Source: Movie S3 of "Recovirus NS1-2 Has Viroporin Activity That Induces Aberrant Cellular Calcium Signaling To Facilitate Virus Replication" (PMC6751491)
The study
The authors infect cultured monkey kidney cells (LLC-MK2) with Tulane virus, a rhesus enteric calicivirus used as a model for human noroviruses. They film calcium in living cells, change the calcium available outside or inside the cells, and test the viral protein NS1-2.

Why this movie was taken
It belongs to the experiments that manipulate calcium during infection. All cells stably express GCaMP6s (green, brighter when cytosolic calcium rises); there is no marker for virus. Three panels, labelled in the frames: left, MOCK (mock-inoculated); middle, TV (10 infectious units per cell); right, TV + BAPTA-AM (infected, in calcium-free medium with BAPTA-AM, which chelates calcium inside cells). Epifluorescence, 20x objective, 37°C; the methods give one or two images per position per minute, starting about 2 h after infection. The printed clock runs from 00.00 to 16.36 hours; whether its zero is infection or the start of filming is not stated, nor whether the decimals are minutes. Scale bar 100 µm.

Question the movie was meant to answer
How does cytosolic calcium behave over time in each of the three conditions, and does the chelator treatment make a difference in infected cells?

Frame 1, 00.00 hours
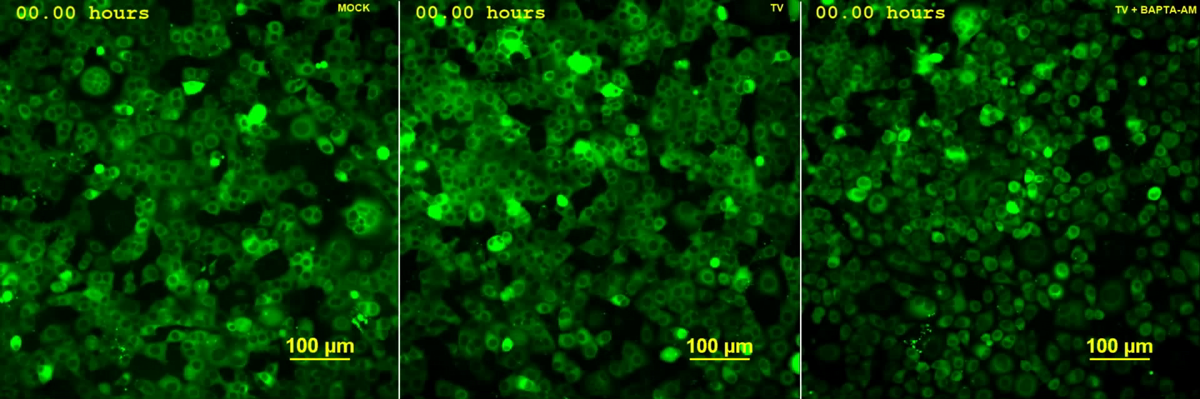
LLC-MK2 kidney epithelial cells hold cytosolic calcium near 100 nM, far below the levels outside the cell and in the ER, because pumps keep exporting or storing what leaks in. Opening ER release channels or plasma-membrane channels therefore raises it quickly. GCaMP6s reports that rise, and since it is mostly kept out of the nucleus, each resting cell appears as a dim cytoplasmic ring around a dark nucleus. Other viruses are known to exploit this gradient; the experiment asks whether Tulane virus does too, and whether BAPTA inside the cell, with no calcium outside to refill it, blunts the response.

At clock zero most cells in all three conditions are at rest. The scattered very bright cells, many compact or rounded, occur in mock too, so they cannot be assigned to infection; they may have high calcium, more sensor or failing membranes, which one frame cannot separate. The infected sheet is slightly brighter in places, but baseline and sensor expression vary between fields.

The chelated cells already differ in shape: many are rounded and separated from neighbours, while mock and TV cells mostly form spread, gapped sheets. Calcium-free medium probably weakened their cadherin junctions and adhesion, so later differences there may not be purely about calcium signalling.

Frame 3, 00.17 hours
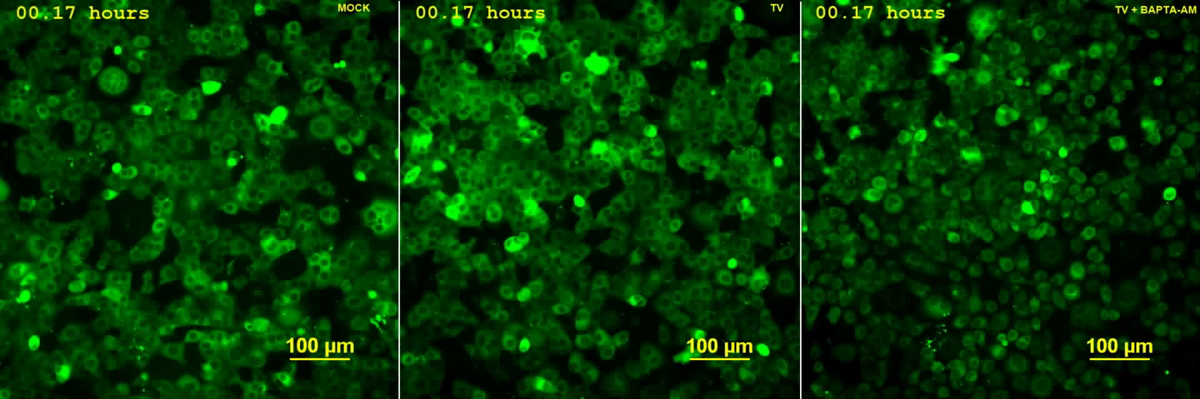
The cells in all three conditions stay at rest over this interval. In mock and TV, most cells remain dim cytoplasmic rings around dark nuclei, and the same few very bright cells persist. All three fields shifted sideways together, so the bright cells newly present at the edge of the TV sheet came into view rather than switching on.

That persistence says something about the bright cells. A signalling transient typically decays within seconds to a few minutes as pumps clear the calcium, so cells equally bright in both frames more likely carry extra sensor or hold calcium high because they are damaged. Frames this far apart could still miss brief spikes.

The infected cells show no response beyond mock yet, as expected if the virus must first make its proteins, NS1-2 among them. The chelated cells are still rounded and perhaps slightly dimmer, but the softer focus makes that uncertain, and with infected cells still quiet there is no response for BAPTA to block.

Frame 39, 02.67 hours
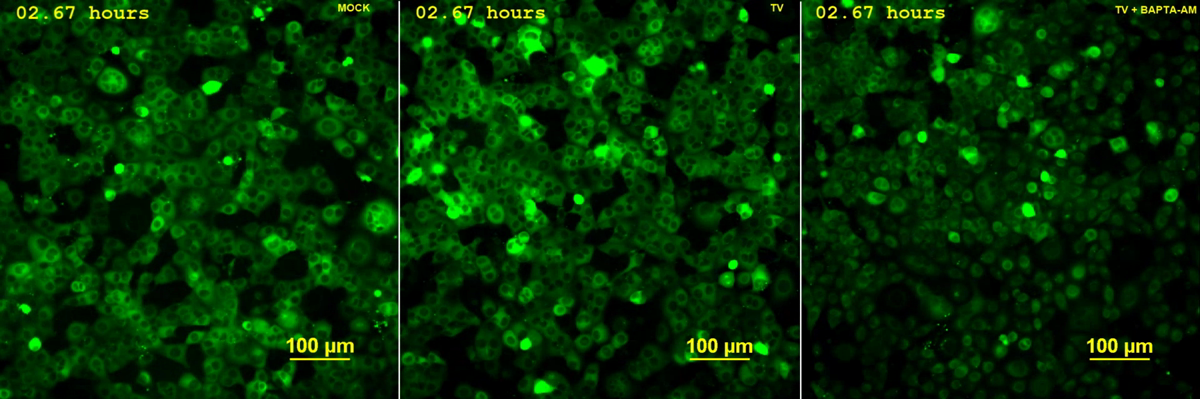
The infected cells have still not mounted a calcium response as a population: by 02.67 most remain dim cytoplasmic rings, like mock. The exceptions are single cells. A cell at the lower corner of the TV sheet flares at 01.33, stays bright to 01.83, relaxes by 02.00, flares again at 02.17 and is dim by 02.50, its body intact throughout. Calcium therefore rose and was cleared twice, by a cell whose pumps still work. A compact cell near the upper edge turns very bright at 01.50 and stays so, which fits lost control or rounding better than a signal. So few cells cannot be credited to the virus.

Mock has similar events. One cell flares at 01.67 and is at rest ten minutes later, and a very bright cell is lost between 00.50 and 1.00, probably by lysis or detachment.

Typical brightness falls in all three conditions, by about an eighth in mock, a sixth in TV and a quarter in chelated cells. Bleaching or settling probably explains the shared part; BAPTA and calcium-free medium may explain the excess. A minority of chelated cells are compact and bright, so some either escape buffering or are being injured by the treatment.

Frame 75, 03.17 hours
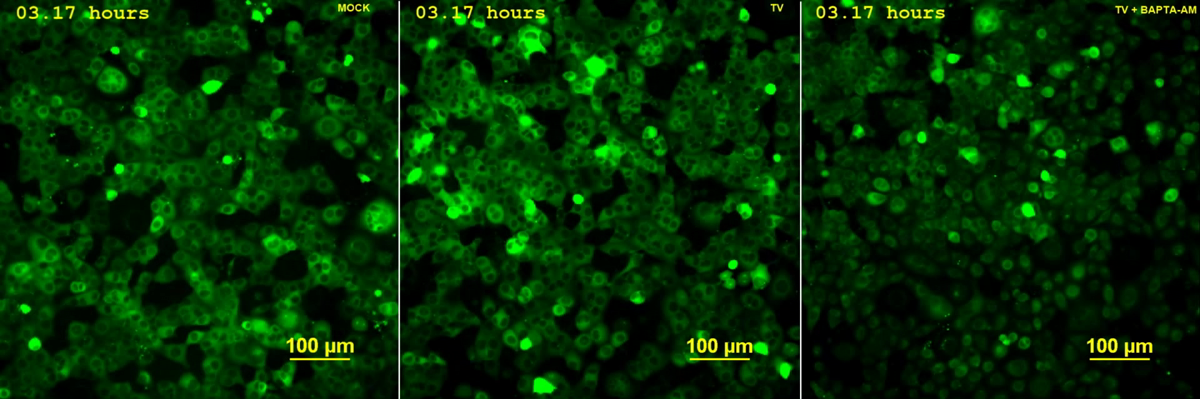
The infected cells still control their cytosolic calcium as mock cells do: in both sheets most cells remain dim cytoplasmic rings around dark nuclei. In the TV sheet most bright cells and patches are the same ones as before, which fits stable differences in sensor level or long-held calcium better than repeated signalling. The exception is the cell at the lower corner that flared twice earlier. It brightens a third time at 03.00 and is already fading at 03.17, so it behaves as a spontaneously oscillating cell. One such cell cannot be credited to the virus.

Another bright TV cell, rounded at 02.67, has become two lobes by 03.17, as expected of a cell completing division; its brightness probably owes much to rounding.

The chelated cells stay dim and rounded, with their bright minority largely unchanged, so BAPTA still has no visible viral response to block.

Clock values such as 02.67 show the decimals are fractions of an hour, in ten-minute steps, and the movie then holds on the 03.17 image, so that stillness is not biology. This quiet rules out a lasting population-wide rise but not early transients.

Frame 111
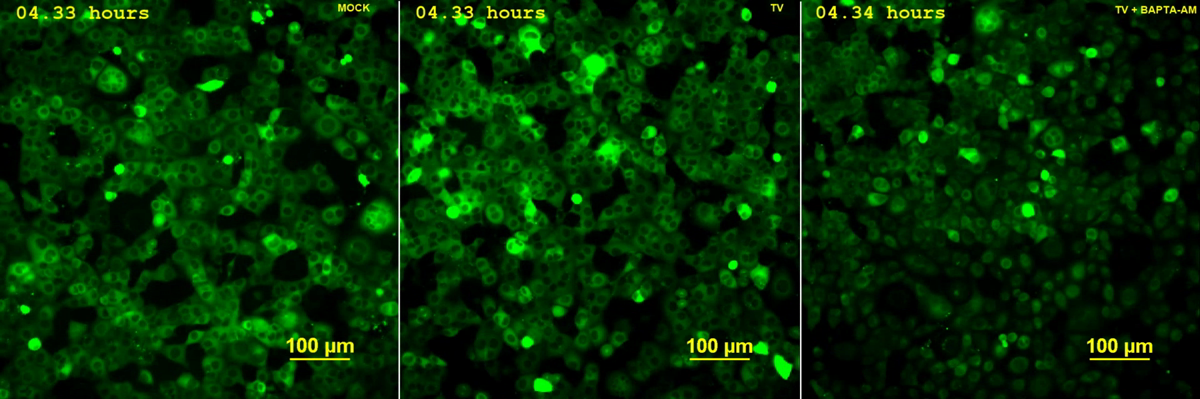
The infected cells still keep resting calcium low and are still dividing. In the lower part of the TV sheet, a cell that was a dim ring at 03.17 is rounded and brighter by 03.83, and by 04.33 two small round cells sit side by side in its place, as expected of mitosis. Nearby, a bright two-lobed pair present at 03.17 has dimmed and flattened into cells with distinct dark nuclei, probably daughters re-spreading. Rounding thickens a cell and concentrates its GCaMP6s, so part of this brightness need not be calcium.

The cell at the lower corner of the TV sheet relaxes to a dim body by 04.00 and flares through its whole length again at 04.33. Repeated rise and recovery at the same place argue for calcium release or entry followed by pumping, not for extra sensor.

Mock cells are largely unchanged. In the chelated condition a large dim cell flares brightly at 03.33, is dim again by 03.50 and flares more weakly at 04.00. BAPTA with calcium-free medium therefore does not abolish spontaneous calcium release in every cell, and the detectable flare shows that the sensor there still responds.

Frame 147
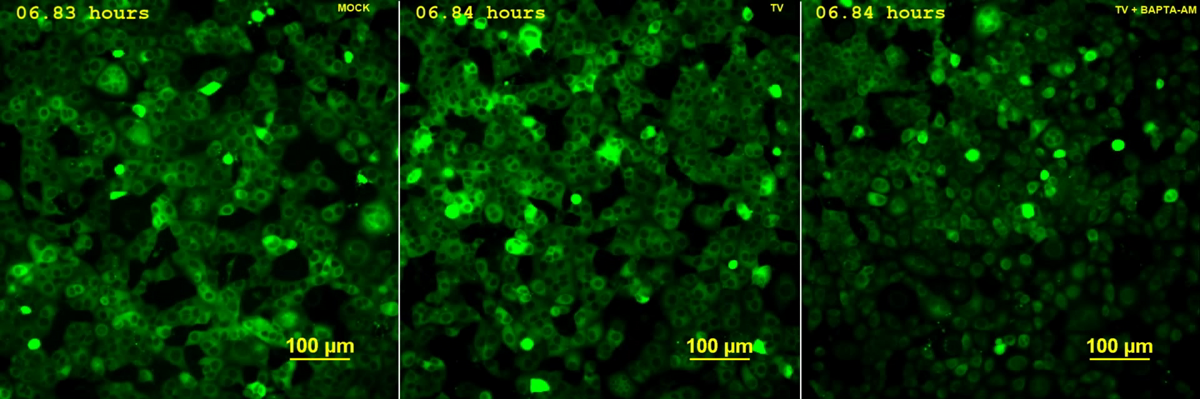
Infected cells still hold cytosolic calcium low as a population: nearly all remain dim rings around dark nuclei, as in mock, so no sustained viral response is visible by 06.84. Single cells nevertheless show reversible calcium rises. One TV cell near the left edge flares throughout at 05.67 and is a dim ring again by 05.83. The lower-corner cell fades after 04.33, flares again at 06.50 and has nearly recovered by 06.84, so it has not been lost.

The large, very bright cell near the top of the TV sheet is gone by 04.67, leaving ordinary dim cells in its place. A swollen or loosely attached dying cell probably lysed or floated off, since simple calcium recovery should leave a recognisable cell body.

In the chelated condition, a small round cell lights up at 05.33 and fades back by about 06.17, so calcium can still rise and be cleared there. Two irregular, moderately bright cells become compact and intensely bright, one by 05.33 and one by 06.34. Both probably contracted and concentrated their sensor, perhaps while losing calcium control. Treatment injury and infection remain inseparable here without an uninfected BAPTA control.

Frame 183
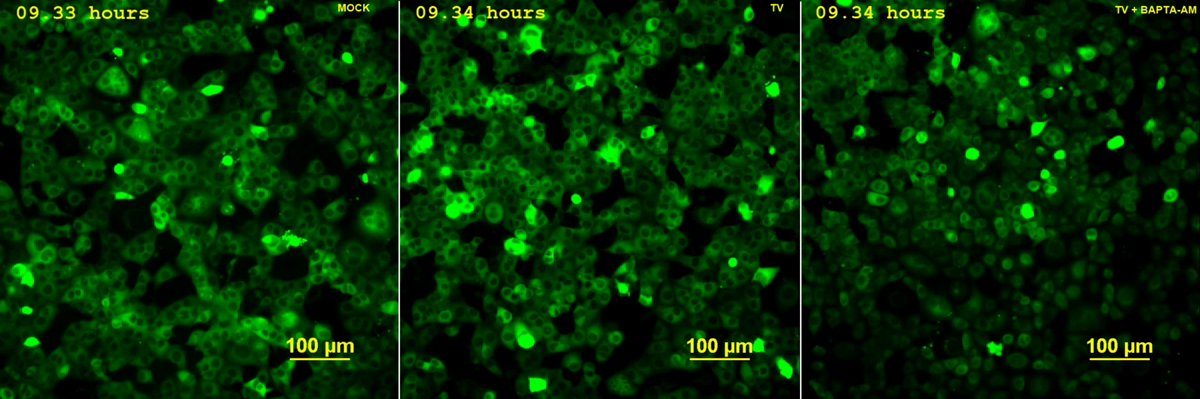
Calcium control is now probably failing in a few more infected cells, but the sheet as a whole still holds calcium low, as most TV cells remain dim rings around dark nuclei. Beside a gap in the lower part of the sheet, a cell that was dim to moderate until about 08.50 brightens by 08.84, and by 09.34 it is intensely bright, shrunken and jagged. A sustained calcium rise with contraction, as in a dying cell, is likely, though shrinkage also concentrates GCaMP6s. Farther down, a bright round cell gives way to a larger, elongated bright one, either by spreading or because a neighbour lit up. The repeatedly flaring cell at the lower corner fires at 08.00, recovers partly, fires again at 08.84, and by 09.34 is brightening once more, so its rests are becoming shorter and less complete.

Mock limits what can be credited to the virus: a modestly bright pair there intensifies by 08.50 and is a ragged, granular cluster by 09.33, probably dying. The chelated population stays dim, yet one cell near its centre newly becomes bright, so BAPTA does not prevent every such event.

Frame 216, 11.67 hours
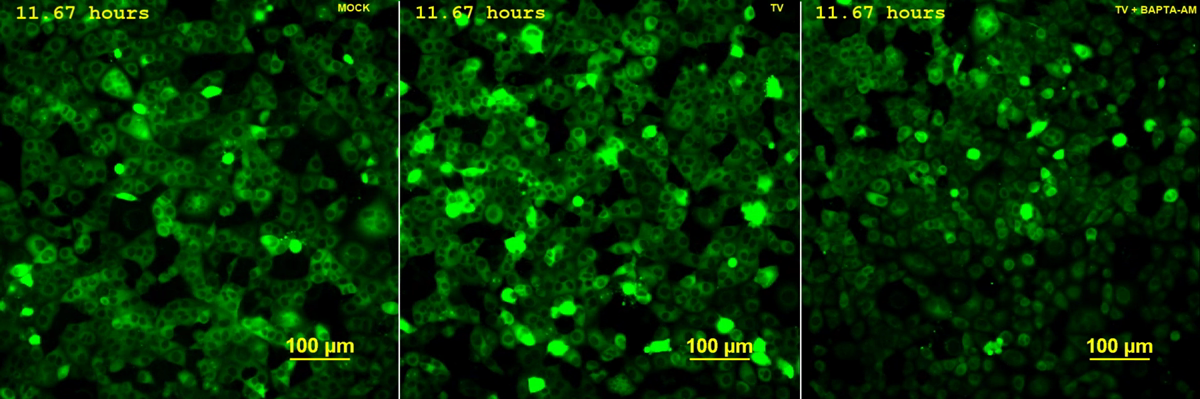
Infected cells are now losing calcium control one by one, and for the first time the TV sheet clearly departs from mock: about nine sites newly become and stay bright there, against none in mock or the chelated field. In its lower part, a dim-to-moderate cell becomes intensely bright between 09.67 and 10.00 while still spread, and another does so between 10.34 and 10.84. Brightening before rounding points to a real calcium rise rather than concentrated GCaMP6s. The first then rounds up and the second turns jagged. A pair near the right edge swells into a lobed, blebbing cluster, and the shrunken cell beside the gap sheds small bright bodies, as in apoptosis.

Other rises reverse. One cell flares at 10.17, is dim at 10.34, then lights again by 10.67 and stays bright; others flare for a single image at 10.67, 10.84 and 11.00. Pumps can therefore still restore rest in some cells, and a spike can precede lasting failure.

Most TV neighbours remain dim rings, so the failure is asynchronous, perhaps because replication progresses unevenly. Viral proteins, possibly NS1-2, may open stores or entry routes, but this movie cannot show which.

Mock's dying cluster breaks down to round remnants. Chelated cells mostly stay dim, consistent with BAPTA blunting the response, though poorer infection or sensor quenching could contribute.

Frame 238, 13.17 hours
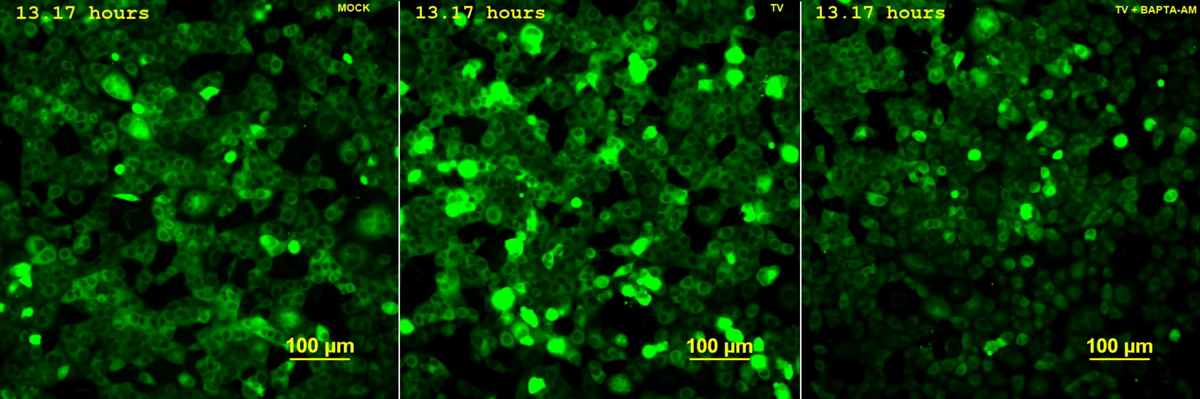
More infected cells lose calcium control, and lasting bright cells accumulate in the TV sheet: about twenty further sites light up and stay bright, and bright area rises from roughly 4% to 5.5% of the field. Beside the gap, a cell that was unremarkable at 11.84 is intensely bright and still spread at 12.00, then turns lobed and jagged by 12.67. A dim cell lower down brightens through 12.34 and is shrunken and irregular by 13.17. Brightening first and deforming later again favours a real calcium rise, with calcium-driven contraction or protease activity probably contributing to collapse. Another cell near the gap flares at 12.50, recovers by 12.67, and is intensely bright at 13.17, so a reversible rise can again come first.

Not all of them shrink. One bright cell enlarges into a smooth globe, and a spindle-shaped one balloons into a sphere, so apoptosis alone may not explain these deaths; swelling suggests failing membranes, though signal saturation exaggerates size.

Mock gains no lasting bright cell, but one near its lower edge flares at 12.00, is bright from 12.34 to 12.83 and has dimmed by 13.00 with its body in place, so uninfected cells can cycle calcium too. Most chelated cells remain dim, so their contrast with TV widens, with the same caveats about infection efficiency and health.

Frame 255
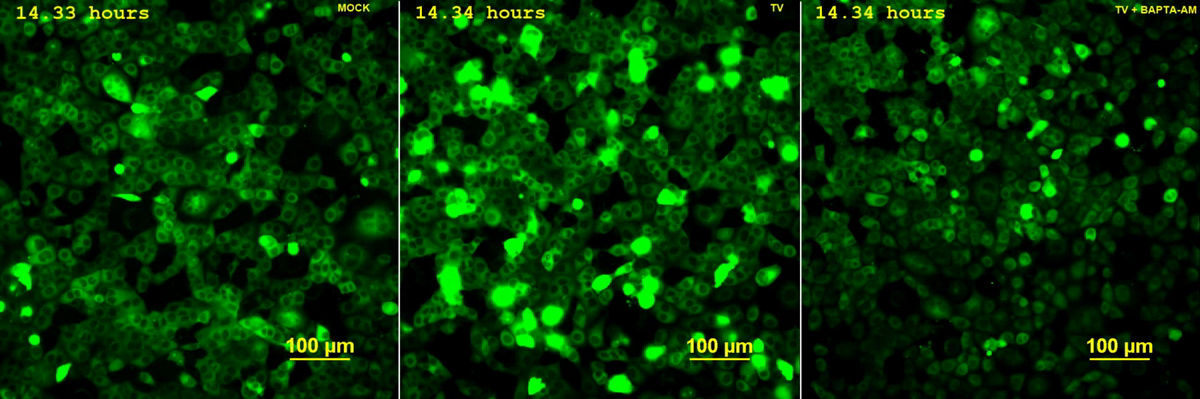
The infected sheet keeps losing cells from calcium control, at differing speeds. Next to a gap in its lower part, a broad, moderately bright cell or close pair climbs from about 13.34 to intense brightness by 14.34 while still spread. Such a slow ramp fits a leak gradually outpacing the pumps, though thickening could add signal. A cell near the middle right of the sheet takes a stuttering course: it flares by 13.67 with its dark nucleus still visible, falls back at 13.84, climbs again and is intensely bright throughout at 14.34. The pumps appear to win once before being overwhelmed. A slender cell in the middle of the sheet flares only at 14.00 and is at rest by 14.17, a fully reversible rise. Another brightens into a pointed shape by 13.84, so contraction is not what brightens it.

Later stages differ too: one spindle-shaped bright cell rounds up, while a bright globe at the left of the sheet shrinks and dims. Leakage of GCaMP6s through failing membranes is probable there, but partial calcium recovery is possible.

In mock, the cell near the lower edge that had dimmed lights again at 13.33 and now stays bright. Chelated cells hardly change, so BAPTA with calcium-free medium still goes with far fewer new failures, without showing whether it blocks calcium alone or also viral replication.

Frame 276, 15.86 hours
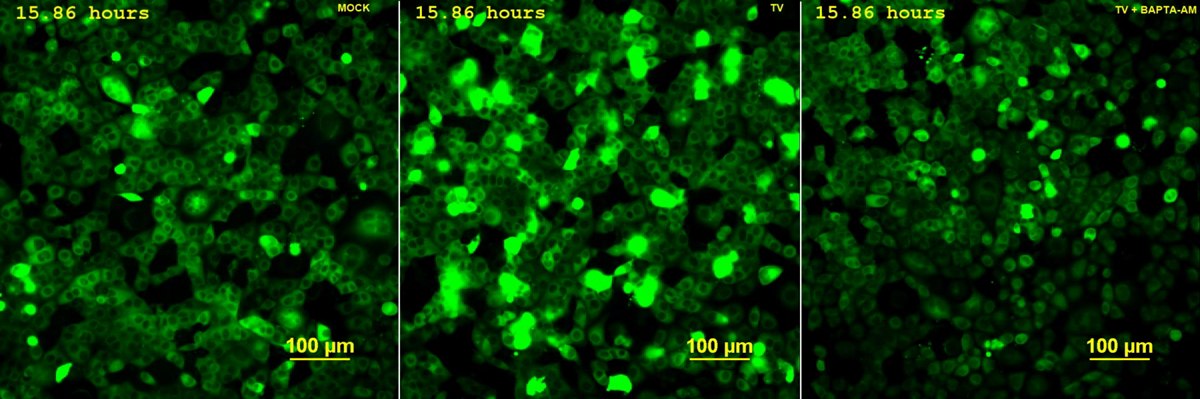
Reversible calcium spikes continue in some infected cells alongside the lasting failures. In the middle of the TV sheet, a cell that already spiked at 10.84 and 13.00 flares throughout at 14.50 and 14.67, then is a ring again by 14.84, its resting signal having about doubled since 05.00. A cell higher up flares at 14.67 only. Recovery with the cell body intact argues against lysis or simple thickening: calcium probably entered through store or membrane channels, and the pumps then cleared it. Sparse sampling would miss most such spikes; in rotavirus-infected cells, faster imaging resolves hundreds of discrete ones, mainly from ER release (PMC6658527).

Another cell in the upper sheet climbs from about 14.67, is bright by 15.00 and stays so, later rounding. One beside a gap brightens at 15.17 to 15.34, dims partly, then brightens again by 15.86, possibly repeated release. A bright globe, largest at 14.50, collapses by 14.84 to a faint patch, fitting lysis or detachment.

Mock remains largely quiet, with one small cell flaring at 14.50 and back at rest by 14.67. Chelated cells show no comparable flares, though one near the upper edge breaks into small bodies, so death continues there despite buffering.

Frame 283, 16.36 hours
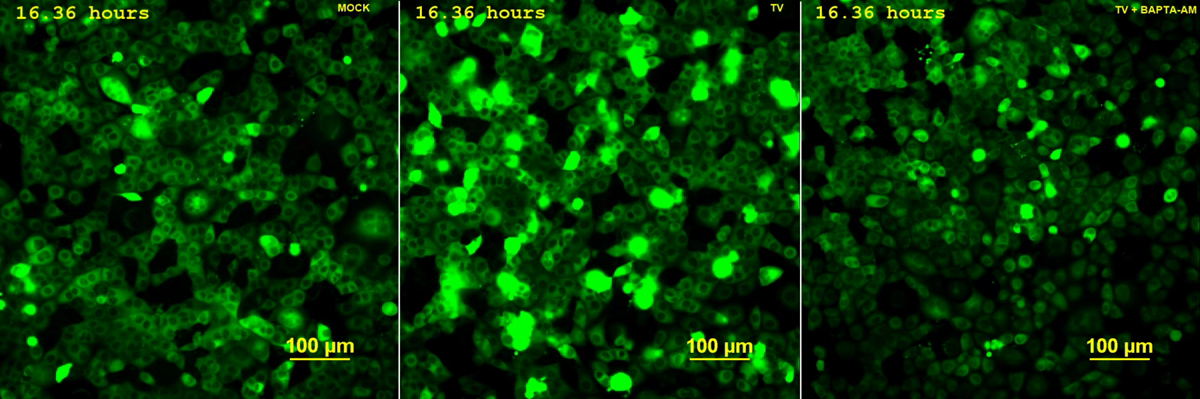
Infected cells go on losing calcium control one at a time to the end of the movie. In the TV sheet, a dim, spread cell beside a bright cluster turns intensely bright between 16.02 and 16.19 and is still bright and spread at 16.36. Brightening without rounding again points to a real calcium rise, probably from channels or leaks admitting calcium faster than pumps clear it. Another cell lights up by 16.36 and a ring-shaped one brightens partly; with no later frame, either could be a spike or a lasting failure. A cell at the left of the sheet, already partly bright, fills in and becomes pointed by 16.02, while a jagged bright cell at the lower edge rounds up.

Mock and chelated cells barely change. Overall, infection goes with late, asynchronous calcium rises, some reversing within ten or twenty minutes and many lasting, and chelation with far fewer. Bright area ends at about 8% of the TV field against 1.6% in mock and 1.1% in the chelated field. That fits calcium-dependent disruption, but without an uninfected BAPTA control or a virus marker, reduced infection, sensor quenching and treatment injury remain possible contributors.

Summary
LLC-MK2 cells keep cytosolic calcium low by pumping it out or into stores; GCaMP6s brightens when release or entry outpaces pumping. Resting cells appear as dim rings around dark nuclei. All three conditions contained scattered bright cells at 00.00, so isolated bright cells do not signify infection. All three dimmed over the first 02.67 hours, the chelated cells most. Mock and TV sheets stayed similar as populations through about 06.84, with some divisions, losses of single cells and a few reversible flares in every condition; one TV cell flared repeatedly from 01.33. A few more TV cells brightened by 09.34, and the sheet clearly departed from mock between about 09.67 and 11.67. Bright area then grew from about 2% of the TV field to 8% at 16.36, against 1.6% in mock and 1.1% in the chelated field. Many cells brightened while still spread, then rounded, shrank or swelled, suggesting that calcium rose before collapse. Others flared and recovered, some before a lasting rise. Most TV neighbours remained dim to the end. Chelated cells were rounded from the start and gained few bright cells.

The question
The movie answers partly. It clearly shows different calcium reporter behaviour: mock stays mostly at rest, TV develops late, asynchronous rises, some spiking and many lasting, and TV + BAPTA-AM shows far fewer. By one count, sites that newly brightened and stayed bright numbered about 65 in TV, three in mock and one in the chelated field. In the same study's Movie S1, cells given ten infectious units likewise brighten late while its mock field stays quiet. Compare 03.17, when TV resembles mock, with 13.17 and 16.36, when TV stands apart from both other conditions. The treatment therefore goes with a strongly reduced response, but the cause is unresolved. BAPTA and calcium-free medium were combined, no uninfected treated control is shown, and chelated cells looked abnormal at 00.00. Reduced infection or sensor signal may contribute, although a chelated cell that flared at 03.33 shows the sensor can still respond there. Ten-minute images miss most brief spikes and favour lasting rises, and there is one field per condition.

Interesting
1. Most TV cells remain dim at 16.36, although ten infectious units per cell should infect nearly all if the dose was effective. In the same study's Movie S2, only about a quarter to a third of cells stain for the viral protein VPg at 12 hours after five units per cell. So many dim cells here may be uninfected or at an early stage, rather than resisting calcium failure; that link is a guess. Test: viral protein staining matched to each cell's calcium trace.

2. Some flares reverse with the cell intact (05.67, 14.00, 14.50–14.67), and at least three TV cells flare, recover and then stay bright (10.17 to 10.67, 12.50 to 13.17, 13.67 to 14.34). Spikes may precede lasting failure as leak overtakes pumping. I am sure of the sequence in those cells, unsure how general it is, and one mock cell did the same (12.00 to 13.33). Test: one-second imaging of tracked cells, with store-release and store-operated-entry inhibitors.

3. Failing TV cells differ: some shrink and bleb, others balloon (11.67–13.17). Apoptosis and membrane-rupture death may coexist. Shapes are moderately reliable, though saturation exaggerates size; death type is uncertain. Test: caspase and membrane-permeability dyes with a calcium-insensitive volume marker, with and without caspase inhibitors.

